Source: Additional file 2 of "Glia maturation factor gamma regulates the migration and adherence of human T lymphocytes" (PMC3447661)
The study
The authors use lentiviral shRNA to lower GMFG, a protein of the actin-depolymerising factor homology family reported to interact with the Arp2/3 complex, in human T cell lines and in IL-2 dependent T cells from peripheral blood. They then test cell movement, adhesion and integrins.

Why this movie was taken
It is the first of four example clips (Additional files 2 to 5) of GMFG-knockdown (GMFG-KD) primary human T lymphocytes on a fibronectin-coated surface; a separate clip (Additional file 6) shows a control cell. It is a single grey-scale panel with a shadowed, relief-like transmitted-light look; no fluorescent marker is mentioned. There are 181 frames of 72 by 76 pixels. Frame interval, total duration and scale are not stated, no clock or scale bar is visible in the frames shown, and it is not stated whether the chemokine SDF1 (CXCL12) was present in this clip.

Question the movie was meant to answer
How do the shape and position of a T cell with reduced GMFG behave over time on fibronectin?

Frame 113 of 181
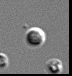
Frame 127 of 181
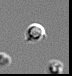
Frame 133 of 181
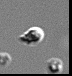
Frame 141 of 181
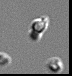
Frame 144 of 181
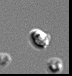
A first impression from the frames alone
The cell may be tethered to one small substrate site that it pivots around and returns to. Seen: the round resting cell sits in nearly the same place at 113-114 and at 177-181, before and after a long bout of vigorous excursions. When it elongates, the end left behind lies close to that same place: the smooth lobe at 124, the rounded back at 133, the rear lobe at 141, the smooth lobe at 154-155, the blunt rear at 162 and the tip of the tail at 170. By eye, the footprint still covers that site in every sampled frame, even when most of the body is elsewhere. Earlier round states (26, 57, 83, 113) also lie along one slow path that resembles the neighbour's creep from 57 onward. Inference: one long-lived adhesion patch or membrane tether could set the rest position. The short travel would then come from a leash plus recoil, not only from unstable fronts. It would also recast the rear advance at 152-154, which the notes read as release, as partly a return to the anchor, because at 150-152 the body was displaced to the other side. The weak point is 150-152, when the body is off-centre and no tether is visible. Known: integrin adhesions must be released at the rear for net crawling.

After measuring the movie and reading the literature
Knockdown T cells swing around one anchored spot
In four of four filmed T cells with reduced GMFG, all from one recording, a part of the cell stays over one small area of the surface while the body swings out and comes back, which locates and sizes the "fixed point" that the authors had already described in words.

T cells crawl by pushing out a front and releasing the rear. The first reader suspected that this GMFG-knockdown cell does not release, and pivots about one small site. No contact imaging exists, so the cause stays untested; what follows is about geometry.

One correction comes first. Neighbours in three knockdown clips share a decaying upward drift. Once it is removed, the 'slow creep' largely vanishes, and resting positions from frame 58 to 178 mostly agree within 2-3 px, for a cell about 21 px wide. Frames before about 60 rest on extrapolation, and frames 2-3 fit it poorly.

In frames 113-181 one patch, 7% of the footprint, is covered in 69 of 69 frames, including the doubtful 150-152. Shuffled steps, rotated shapes and permuted positions never reproduced this. Against a leash, the thick body leaves the patch in only 10 of 181 frames: a cell that merely stays put would look much the same.

The other clips decide. A site was taken from one half of each clip and tested in the other half, only in frames with the body off it. It stayed covered in 193 of 193 frames and 40 of 40 excursions in Additional files 3-5, and in 11 of 12 frames here, against 24-59% expected for randomly turned shapes. The one control cell crossed its field; the same test gave 0-30%. Drift measured largely on other cells raised Additional file 4 from 83% to 100% coverage. But the four knockdown clips share one brightness flicker, so they are four chosen cells from one recording.

The best reading is a persistent attachment zone, usually toward the rear, combined with fronts that collapse. Whether it is one adhesion, several that hand over, or integrin at all cannot be seen. The paper's adhesion assays and beta1 tail bias fit, mostly in another cell type.

This is not new in kind. The source says these cells cannot fully detach and extend processes 'from a fixed point', and plots their confined tracks. Another 2012 paper names T cells that move around a fixed contact point 'tethers', and failed rear release is known after calpain inhibition or Mst1 loss. What is left is an upper size for the anchor, its persistence and the repeated return to it, in four cells. The next step is contact imaging with alpha5beta1 release.

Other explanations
1. Chance overlap of a slow random walker. Against: shuffled-step and block nulls in all four cells. Under 3%.
2. The body simply stays put and fronts fail, with no leash. It can nearly explain the main clip (body-disc occupancy 0.95). Against elsewhere: body-disc occupancy falls to 0.49, 0.81 and 0.62, yet 193 of 193 held-out off-body frames keep the site covered. A short extension that keeps its rear would also cover the site within one excursion; return to the same site over 40 of 40 excursions is harder to explain so. About 10% overall, 30% for the main clip alone. Front collapse probably coexists with anchoring.
3. Several neighbouring adhesions that are renewed or hand over within one zone. Not excluded: half-clip sites differ by 0-3.6 px and turnover is invisible. About 50%, a weaker form of the best explanation.
4. Debris or substrate defect hidden under the cell. None seen; one under each of four cells is unlikely. About 3%.
5. Stage drift or segmentation halo. Drift is real but hides the effect; the site survives 2 px erosion and 0.5-0.8 times drift in this clip. It does not survive 3 px erosion in full.

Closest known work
Nearest: PMC3447661 (source, opened): same cells; states non-detachment and a fixed point. Left as new: the location, upper size and duration of that point, and the held-out return to it, in four cells.
PMC3428288 (opened, passages; human T cells on ICAM-1): defines polarized T cells 'that moved around a fixed contact point' without travelling as 'tethers'. Same behaviour named as a class; other substrate, excluded from its analysis.
PMC2994845 (opened, passages; calpain 2, T cells on ICAM-1): inhibition leaves the trailing edge attached, cells elongate and slow. Same rear-release failure; LFA-1, and cells still advance.
PMC4136924 (opened, passages; Mst1-deficient T cells): multipolar cells, difficult uropod detachment, long uropods; LFA-1/ICAM-1.
PMC9630475 (opened, passages; neutrophils): uropod retraction defect with elongation; chemotaxis, not pivoting in place.
PMC3656870 (abstract only): alpha4beta1 membrane tethers in monocyte arrest; force measurements, not crawling.

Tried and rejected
Creep as cell movement: rejected, mostly stage drift shared with neighbours. One large neighbour in Additional file 3 gave a bigger, irregular displacement (7 px against 3.9 px) and was left out of the drift fit. Four independent knockdown movies: rejected; brightness flicker correlates at 0.98-0.99 at fixed lags of 0, 65 and 59 frames. Site at the tail tip as a rule: rejected. Step-direction bias as proof of a leash: set aside, since extension and retraction alone give it. Frames 150-152 as an exception: rejected, the site is covered. A check failed and was rerun as a check. The control contrast is one selected cell, and that clip may differ in scale and interval.

